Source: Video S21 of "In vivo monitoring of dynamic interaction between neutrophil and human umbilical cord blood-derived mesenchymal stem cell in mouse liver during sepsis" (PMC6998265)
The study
The authors inject human umbilical cord blood-derived mesenchymal stem cells (hUCB-MSCs) into mice, induce a sepsis-like state with bacterial lipopolysaccharide (LPS), and image host cells and injected cells in the liver of living, anaesthetised mice by two-photon microscopy.

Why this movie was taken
It is one of four matched conditions (control, LPS only, hUCB-MSCs + LPS, hUCB-MSCs only) in CX3CR1-GFP+/− mice; this is hUCB-MSCs + LPS. Cells were given intravenously 24 h before intraperitoneal LPS (0.5 mg/kg); imaging began about 6 h after LPS. Green: CX3CR1-GFP cells, which the authors call hepatic stellate cells here (they note liver capsular macrophages are also GFP-positive). Red: hUCB-MSCs labelled with CellTracker CMTPX. Blue: second harmonic generation from fibrillar collagen. The paper does not explain the small white-cyan or yellow spots. Single panel, one frame per 60 s, clock 00:00:00 to 00:51:00 (h:min:s). Scale bar 40 µm.

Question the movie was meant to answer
What shape and motility do the GFP-positive cells have in this condition, and how do they behave relative to the red cells?

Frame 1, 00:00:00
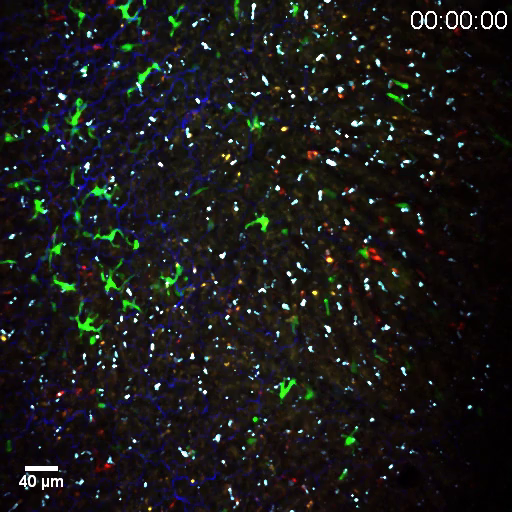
This is the outer liver of a living mouse, where hepatocyte plates alternate with sinusoids, the narrow capillaries in which intravenously injected cells tend to lodge. Fibrillar collagen, seen by second harmonic generation, forms thin wavy strands mainly on one side of the field, a pattern that suggests the optical plane grazes the capsule there and cuts deeper parenchyma elsewhere. CX3CR1-GFP cells concentrate among these strands. Many are stellate, roughly 30-50 µm across with several branched processes; those away from the collagen are sparser and often short or spindle-shaped. The authors call them hepatic stellate cells, but their branching and collagen-rich location also fit capsular macrophages, which normally survey the liver surface, and GFP alone cannot decide.

About 6 h after LPS, circulating endotoxin should have activated sinusoidal and resident immune cells. The experiment asks whether GFP-positive cells then extend processes, migrate or engage the hUCB-MSCs. The CMTPX signal is scattered in small, irregular pieces, many smaller than an intact MSC, so some may be cell fragments or dye taken up by host phagocytes. One GFP-positive cell touches a CMTPX cluster, though a single frame cannot distinguish interaction from chance proximity. The multichannel spots may be autofluorescent granules or droplets.

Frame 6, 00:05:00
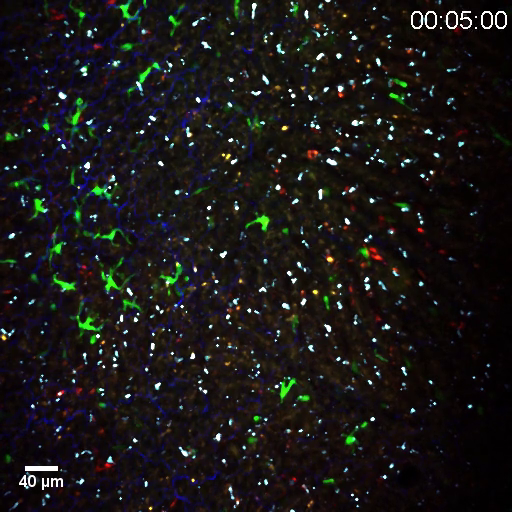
Two kinds of CX3CR1-GFP behaviour are separating. The large branched cells among the collagen keep their positions and main arms for 5 min, as expected of resident cells anchored in tissue. A minority of small, compact cells move. One, at the tip of a branched cell's process, leaves after 1 min. A similar body appears about 30 µm away beside the next branched cell at 2-3 min, then is gone by 4 min; these may be one cell. Deeper in the parenchyma, a short rod-shaped cell travels roughly 20 µm, about 4 µm/min, while others shorten or change outline.

Such movement fits CX3CR1-positive monocytes crawling in sinusoids better than stellate cells, though vessels are unlabelled. My first note should therefore have allowed for GFP-positive leukocytes among the short cells.

The CMTPX pieces stay put, and the GFP-positive cell touching their cluster remains there. This contact persists without visible engulfment or obvious recruitment of other cells.

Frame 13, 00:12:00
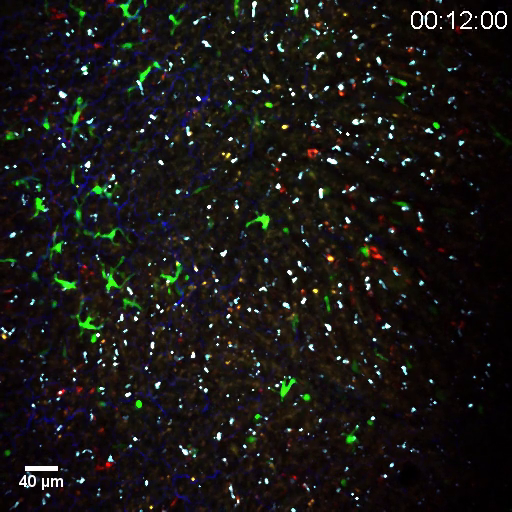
A small population of CX3CR1-GFP cells is trafficking past a stationary resident network. In the deeper parenchyma, a compact cell overlaps a dim branched one. It creeps a few micrometres by 8 min, speeds up over the next 3 min, and is gone at 12 min, leaving the branched cell in place. A rounded cell now lies about 45 µm further on; if it is the same one, it probably let go and was carried by flow.

The rod-shaped crawler turns back after 6 min, retraces about 17 µm in 3 min, then rounds up and dims near where it began. Reversal is hard to explain by passive drag and fits active crawling; patrolling monocytes crawl independently of flow direction (PMC4072804). Another compact cell rests at a process tip of a round-bodied branched cell until 10 min, then backs off about 10 µm in a minute. Such brief contact could be sampling of a resident cell, or chance.

Two more compact cells appear, one by 10 min and one by 11 min. The first shifts about 14 µm in 2 min, initially with a fainter body behind it. LPS may promote this traffic, but only the matched controls can show that.

The stellate cells near the collagen keep their main arms. The CMTPX cluster and its GFP-positive neighbour also stay put, and none of the newcomers gather on CMTPX pieces.

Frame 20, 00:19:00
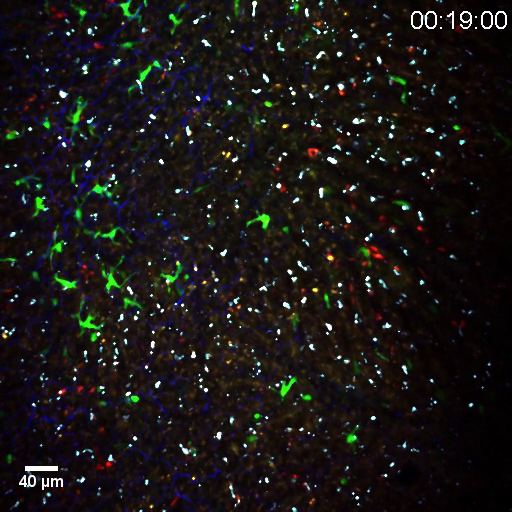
One compact CX3CR1-GFP cell crawls until it meets CMTPX-labelled material. The rounded cell beyond the dim branched one, probably the one I suggested had let go, covers about 25 µm over 7 min, with its longest step, 8-9 µm, between 16 and 17 min. That step brings it alongside a small CMTPX streak, where it slows to 1-2 µm/min. Arrest there could mean adhesion to labelled material, but stop-and-go crawling produces pauses anywhere, and one encounter cannot show attraction. The pace fits a monocyte patrolling a sinusoid wall; the earlier 45 µm jump still needs flow or a different cell.

At the larger CMTPX cluster, the GFP-positive cell is thinning: its in-focus body is about 30% smaller than at the start. From about 16 min, GFP signal also rises beside a smaller CMTPX piece next to it, roughly 15 µm from the body. This may be a process of the same cell, a second cell, or either coming into the plane. Neither contact shows engulfment.

Elsewhere, a fainter GFP-positive body closes in behind the compact cell near the edge of the collagen zone and lies against it by 18 min. The dim branched cell left behind by the crawler shrinks to a short crescent, as if drawing in its arms. Collagen-associated stellate cells keep their main arms and positions.

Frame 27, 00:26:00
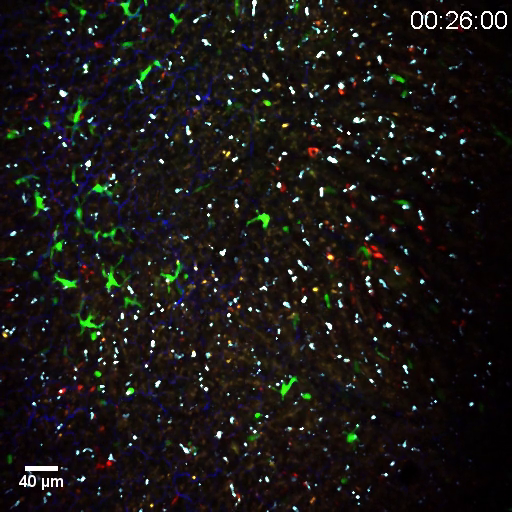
Several compact CX3CR1-GFP cells are on the move, and two of them meet or leave CMTPX material. The crawler resting along the CMTPX streak stays until 21 min. It is gone at 22 min, with only a faint, stretched trace about 17 µm beyond, as if released into flow; the streak remains. Among the collagen, a dim compact cell appears by 20 min and stretches toward a branched stellate cell. At 25 min a rounded body is on the far side of that cell, and at 26 min it caps another CMTPX piece. It probably slid past the resident cell, although a dim body still lies behind, so two cells may be involved.

Just outside the collagen-rich zone, the fainter follower slips past the rounded cell by 20-21 min and moves ahead. Between 22 and 24 min it covers about 30 µm, with a midway position at 23 min, so this was fast crawling at about 15 µm/min rather than an unseen jump. This lies within the 2-21 µm/min reported for patrolling monocytes (PMC4072804). It was already a separate body before parting, which argues against division. It stops 12-14 µm from CMTPX pieces.

At the main CMTPX cluster, the GFP-positive cell thins into an arch, and the GFP signal beside the smaller piece persists. The cluster stays intact. One collagen-associated stellate cell becomes beaded without migrating.

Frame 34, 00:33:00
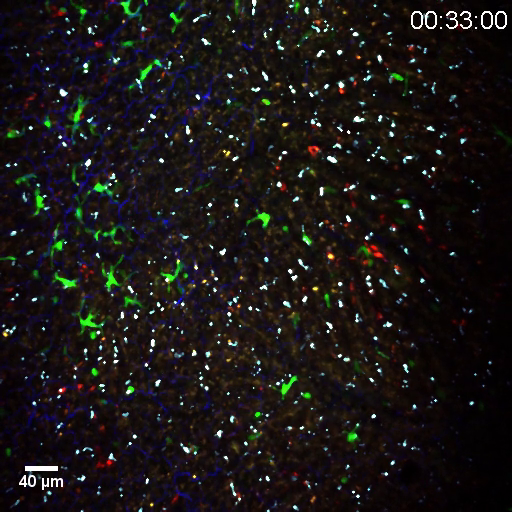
Another compact CX3CR1-GFP cell enters view and crawls steadily, which adds to the evidence for patrolling leukocytes in the parenchyma. It appears by 27 min beside the isolated branched cell in mid-field, near a small dim GFP-positive body that stays put, so that body did not simply move. It pauses for about a minute, then travels roughly 20 µm by 33 min, averaging 3-4 µm/min and lengthening along its path. This suits a monocyte that adhered, polarised its actin and crawled along a sinusoid wall. Its abrupt arrival could reflect flow or movement in depth. It ends well short of the main CMTPX cluster, so directed migration cannot be inferred.

Other compact cells have stopped. The cell that capped a CMTPX piece among the collagen is still there at 33 min, a contact lasting at least 7 min. The one near other CMTPX pieces shifts only a few micrometres. At the main cluster, the GFP-positive cell keeps its thin arch, while the GFP-positive body beside the smaller CMTPX piece becomes brighter and more compact. The overlap of GFP with CMTPX in the arched cell has shrunk rather than grown, which gives no support for dye uptake.

The dim cell that had drawn in its arms now forms a slender process about 25 µm long beside its rod-shaped neighbour, so a fixed cell can remodel within minutes, unless a change of depth revealed the process. Collagen-associated stellate cells hold their positions with only minor reshaping.

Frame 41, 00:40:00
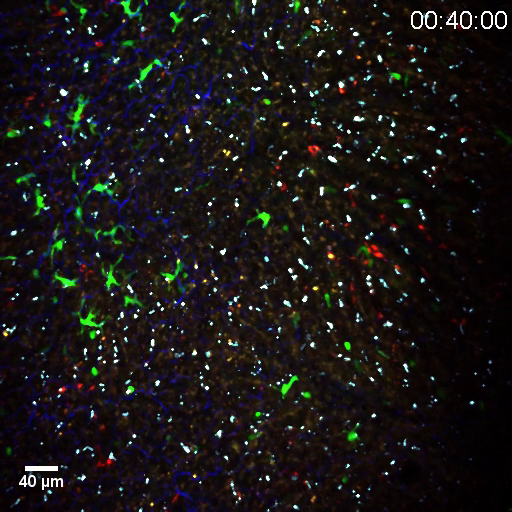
The compact CX3CR1-GFP cell that had been crawling away from the isolated branched cell in mid-field leaves its position between 33 and 34 min, probably detaching into flow. By 34 min a similar compact cell lies about 120 µm away where none was visible. If this is the same cell, the jump within a minute far exceeds its earlier 3-4 µm/min crawl and needs transport by blood; a second cell arriving while the first leaves focus remains possible. The newcomer holds still until 36 min, moves about 15 µm by 38 min, then stops again. This resembles re-adhesion followed by stop-and-go patrolling by a monocyte in a sinusoid.

The small dim body and branched cell it left behind stay put, as does the collagen-associated stellate network. The GFP-positive cell keeps its place at the CMTPX cluster without visible engulfment. The newcomer arrests well away from this cluster, so the relocation offers no evidence of recruitment to it.

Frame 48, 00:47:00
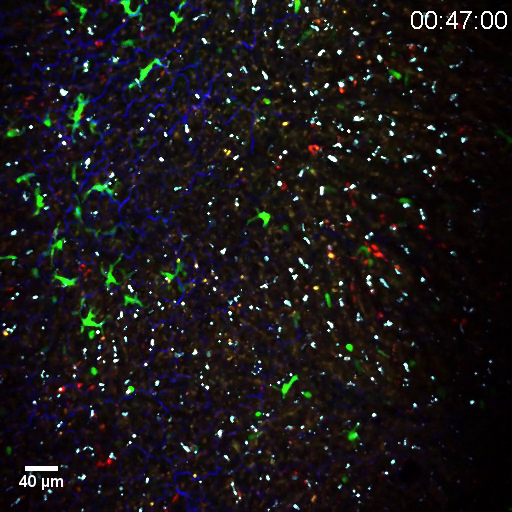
One branched CX3CR1-GFP cell at the edge of a ring-like group among the collagen fades almost from view. From 41 min its body, arms and the brighter short segment beside it dim together, and by 47 min the cell has lost about four fifths of its GFP signal. Collagen strands sharpen in the same place, and neighbouring stellate cells dim by about 10-20%. A small body beside another branched cell dims as well. The simplest reading is a slow local shift in depth that carries this thin cell out of the optical plane. Process retraction or loss of GFP is less likely, because arms and body fade in step without changing position.

Traffic is low but has not stopped. A faint compact cell deeper in the parenchyma travels about 30 µm between 40 and 47 min, nearly half of it between 45 and 46 min, then slows. This again resembles stop-and-go patrolling. Most other compact cells stay within a few micrometres of their places, as adherent cells do between bouts of crawling.

The GFP-positive cell at the main CMTPX cluster and the body beside its smaller piece keep their places, as does the cell capping the CMTPX piece among the collagen. The CMTPX material stays in place, so these contacts look stable rather than like active clearance.

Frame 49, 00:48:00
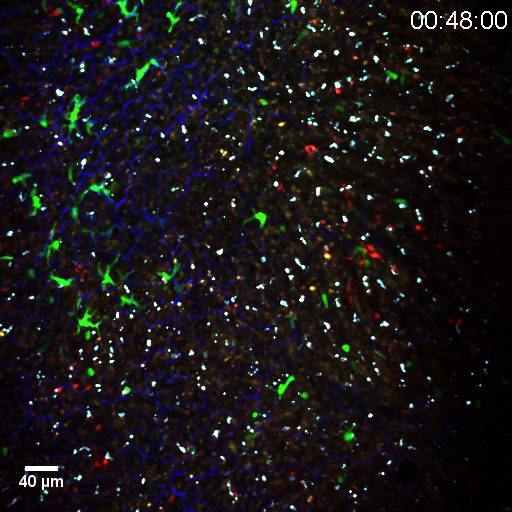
Compact CX3CR1-GFP cells barely move relative to the tissue during this minute, and none clearly arrives or leaves. GFP-positive cells, CMTPX pieces and collagen all shift together by about 4-5 µm, so the liver itself moved, probably with breathing, gut movement or slow settling. Before this step, the tissue had crept only about 0.1 µm/min, far too slowly to produce the crawls and jumps seen so far. Relative to the collagen, the branched cells keep their positions, and the compact cells in the parenchyma keep their spacing to within about 3 µm, consistent with continued adhesion between bouts of crawling.

The fading cell of the ring-like group does not recover; its body and arms continue to dim in place. That makes a brief flicker unlikely and fits a lasting change in depth. The GFP-positive cell and its CMTPX cluster move as a unit, keeping their contact with no visible engulfment, and the cell capping the CMTPX piece among the collagen also stays with it.

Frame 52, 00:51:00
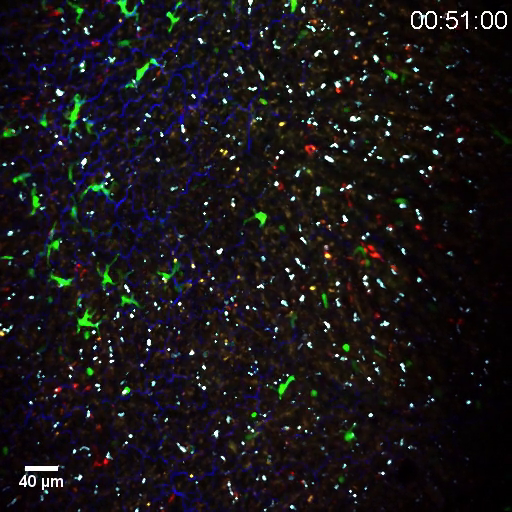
Two compact CX3CR1-GFP cells crawl while most others stay almost still. One starts beside the elongated GFP-positive cell just outside the collagen-rich zone, rounds up, and moves about 12 µm away in 3 min, more than half of it in the last minute. The elongated cell barely moves, so tissue drift cannot explain the widening gap. The faint compact cell deeper in the parenchyma advances about 9 µm in the same time. These paces, 3-4 µm/min, match the earlier crawling and fit monocytes patrolling sinusoids, though neither cell identity nor vessels are labelled.

Most branched cells near the collagen keep their positions and main arms, as expected of anchored stellate cells or capsular macrophages. The fading cell of the ring-like group is now almost invisible, with collagen clear in its place, which fits loss from the plane better than migration.

The GFP-positive cell remains at the intact CMTPX cluster, and the body beside the smaller piece persists. The cell that capped a CMTPX piece among the collagen at 26 min is still there, about 25 min later. These long contacts, and one brief one, show that GFP-positive cells do meet CMTPX material, but no crowd forms and no engulfment is visible. Whether the contacts exceed chance, or depend on LPS or hUCB-MSCs, needs matched conditions.

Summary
In this LPS-exposed liver, a stationary branched CX3CR1-GFP network coexists with a small, mobile population of compact cells. The branched cells, mainly among capsule-like collagen, held their positions for 51 min and remodelled only locally; one in a ring-like group faded almost from view after 41 min, probably by slipping out of the plane. They could be stellate cells, as the authors call them, or capsular macrophages. Compact cells alternated between arrest, crawling at about 4 µm/min, faster bursts near 15 µm/min and abrupt relocation. One crawled about 25 µm between 12 and 19 min; a second passed another and ran 30 µm ahead at 22-24 min; a third crawled until 33 min, then disappeared as a similar cell appeared about 120 µm away. Patrolling monocytes, which crawl in sinusoids even without infection (PMC4072804), best explain this, although one-minute sampling cannot prove identity across jumps. CMTPX material stayed largely in place. Its main cluster kept one GFP-positive neighbour that thinned from a rounded body to an arch, while a second GFP-positive body appeared beside a smaller piece from about 16 min and stayed. One crawler lay along a CMTPX streak at 17-21 min and left; another capped a CMTPX piece by 26 min and remained to the end. No engulfment was visible.

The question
The movie partly answers it. GFP-positive cells are either branched or elongated and nearly immobile (compare 0, 12, 33 and 47 min), or compact and intermittently motile (0-8, 12-19, 20-24, 27-38 and 44-51 min). They do contact CMTPX material: two contacts lasted at least 25 min, one persisted from about 16 min beside a smaller piece, and one lasted about 4 min. I saw no crowding, clear directed migration or engulfment, and these few contacts cannot be told from chance encounters. The motile cells may be leukocytes, so their behaviour should not be assigned to stellate cells. Much CMTPX signal is smaller than an intact MSC, so contact with living hUCB-MSCs is also uncertain. Compact GFP-positive cells also crawl in the authors' single control and cells-only fields, so crawling is not special to this condition; any effect of LPS or hUCB-MSCs on it needs replicates matched for depth.

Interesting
1. A compact GFP-positive cell stayed beside an elongated cell outside the collagen for about 48 min, moving only about 4 µm after the first 6 min, then rounded up and crawled off. It is visible in every frame, so identity is fairly secure. This could be prolonged adhesion or signalling between them. Faster volumetric imaging with labelled vessels and monocytes, plus integrin blockade, would test it.

2. That elongated neighbour has two arms at 0 and 12 min but essentially one rod by 33 min, so a fixed cell may retract or fold a process. The outline change is clear; its cause is moderately uncertain because focus could contribute. Z-stacks and desmin or F4/80 staining would test motion and identity.

3. One CMTPX body, roughly 12-15 µm across, looks ring-like around a dark centre from the start, and a short tongue extends from it by 33 min. It could be a rounded MSC with an unstained nucleus, or a GFP-negative phagocyte carrying dye. I am unsure which. Human nuclear antigen, macrophage and viability staining would distinguish these.

